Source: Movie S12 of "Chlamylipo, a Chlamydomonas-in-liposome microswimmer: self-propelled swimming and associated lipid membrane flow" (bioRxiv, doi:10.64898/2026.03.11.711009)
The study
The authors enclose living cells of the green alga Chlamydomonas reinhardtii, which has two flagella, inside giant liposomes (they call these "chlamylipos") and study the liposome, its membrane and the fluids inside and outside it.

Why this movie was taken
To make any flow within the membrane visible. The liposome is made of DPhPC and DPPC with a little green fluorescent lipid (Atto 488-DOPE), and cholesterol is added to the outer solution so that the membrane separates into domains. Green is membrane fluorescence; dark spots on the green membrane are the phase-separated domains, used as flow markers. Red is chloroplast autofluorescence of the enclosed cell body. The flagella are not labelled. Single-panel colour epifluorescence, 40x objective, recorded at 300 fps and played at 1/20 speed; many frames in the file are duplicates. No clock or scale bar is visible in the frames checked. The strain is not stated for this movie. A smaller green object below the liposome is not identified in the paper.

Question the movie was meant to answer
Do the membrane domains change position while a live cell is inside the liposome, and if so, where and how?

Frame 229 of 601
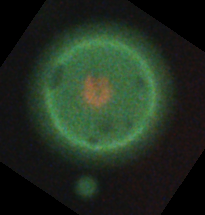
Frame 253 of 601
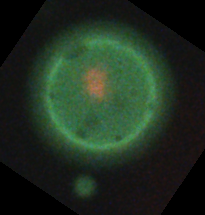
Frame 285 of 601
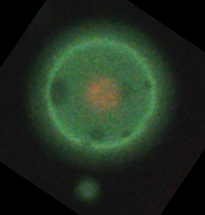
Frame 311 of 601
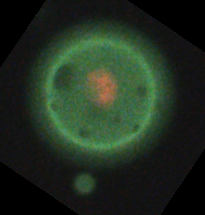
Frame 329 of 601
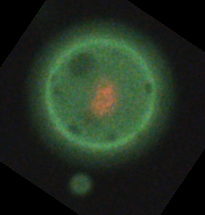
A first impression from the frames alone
Once-per-cycle sampling shows one-way circulation of the large domain beneath the rocking. Seen: at frames about one rocking period apart (206, 275, 343, 412, 481, 547) the large domain lies in turn at the front of the starting flank, mid-flank, rear flank, behind the cell, the opposite flank, and further forward on it. Each step is anticlockwise. Read by eye, the net turn is roughly 260 degrees, and the domain is closest to the centre midway. The notes describe to-and-fro sweeps but not this steady residual. Inference: the back-and-forth flow is rectified into slow mean transport, as a Stokes-like drift or a mean vortex around the pole, so an oscillating swimmer could still mix the membrane. A slow roll of the whole liposome is the main rival.

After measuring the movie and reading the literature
Membrane patches drift opposite ways around a trapped swimmer
In one lipid bubble holding a spinning alga, one large membrane patch near the equator crept steadily against the cell's spin while small patches nearer the rear crept slowly with it, which a simple roll of the whole bubble does not fit.

The claim below rests on one liposome, and Movie S13, the only other domain movie, does not reproduce it. The cause was not tested directly.

A single alga spins inside a phase-separated liposome, and dark membrane patches swing north-south as its flagella pass. The first reader saw that one large patch does not return to its place, suspected rectified transport, and named a roll of the liposome as the rival.

The net displacement is real. After registration the patch crosses the visible face left to right, about 104 degrees of longitude between frames 283 and 571. The anticlockwise turn is not. The reader's steps are 66-69 frames, but this patch's stroke interval is 59.8. Sampling at northern instead of southern turning points reverses most of the apparent turn.

Small rear patches drift the other way: 7 of 7 well-sampled track fragments, at 3-12 degrees per 66 frames, with one short fragment opposed. The large patch moves about 24-27 during its crossing. Small equatorial fragments are too short to settle it: 4 go with the large patch, 1 against, 1 neither. Front patches are mixed.

Widefield does not say which face a patch lies on, so I used timing. Southward strokes travel as a leftward wave of 66.2 frames, matching the cell's half-turn from chloroplast fluorescence, 65.9. The large patch meets strokes more often than this, and the longest rear track less often (69.7 +/- 0.4). Those two move in opposite senses relative to the wave. Pooled rear intervals, 67.2 +/- 1.7, do not show the shift. A free rigid rotation explains 8% of displacement, or 37% if rear patches are put on the far face, so pure roll is unlikely in this movie.

Inference: a rotating vortex pattern carries material by Stokes drift. An illustrative flow with similar swings gives the right signs and order of size, but somewhat too little at the equator, and its front-side prediction is not seen clearly. Fixed-point mean azimuthal flow includes zero in all seven bands, with wide intervals that mostly lean the way of the drift. Torque-driven counter-flow is therefore a serious rival.

Fig. 5 of the paper plots both drifts as time-coloured trajectories, but the text speaks of meandering and oscillation, and the map is in the cell's rotating frame. Published text agrees. Cell-free domains are stationary in Fig. S5. The nearest paper opened, on a driven particle in a vesicle, reports slip without rigid rotation (PMC12931262); opposite drifts under a living swimmer are what remains new. Two-plane tracking of many equatorial patches in several liposomes would decide.

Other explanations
Mean azimuthal counter-flow driven by flagellar torque and its reaction (about 35%): same signs, torque-free overall; a check neither detects nor excludes it. It could supply much of the equatorial drift. The paper says such oblique flows could not be detected.
Whole-liposome roll in S12 (about 8%): a free 3D rotation explains 8% of one-cycle displacement with all domains on one face, 37% with rear domains put on the far face; separately the large domain needs 20.5 and rear 5.7 deg per cycle about the vertical, and two long tracks have opposite Doppler shifts. A roll PLUS slip remains possible, and a roll is not excluded in S13.
Line tension or domain-domain pushing (about 5%): contact is seen near frames 449-481 (by eye) but does not explain steady opposite drifts.
Mean vortex about a pole: no support; the apparent sense reverses with sampling phase.
Different patches mistaken for one, stage drift, spliced frames: not supported.

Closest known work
Nearest opened: PMC12931262 (passages): a magnetic particle driven inside a vesicle; membrane defects trace vortex-like paths, no rigid membrane rotation, an internal counter-rotating vortex. Left as new: a living swimmer, a rotating multi-vortex pattern, and opposite slow drifts at equator and rear.
PMC13333194 (opened): published version of the source; same data, no net lab-frame drift discussed in the passages read.
PMC9407364 (opened, passages): bacteria propel vesicles through membrane tubes; no domain drift found.
PMC8860840 (search abstract only): squirmer in a drop, theory. Stokes drift itself is established knowledge.

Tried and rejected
Reader's 260 deg anticlockwise turn (sampling phase). Apparent factor of two against the paper's 2.2 Hz (a check assumed 300 decoded images/s; Fig. 5d times resolve it). Loop handedness as a face test: mixes limb and latitude effects. Front tracks above 60 deg, mixed signs (+23, -7, -13, +17), set aside as possible edge artefacts. S13: crowded and deforming; no counter-drift found. Half-turn of 64.4, which averages in the poorer y fit, gives +13.9 and -13.7 deg; signs hold for the two long tracks.

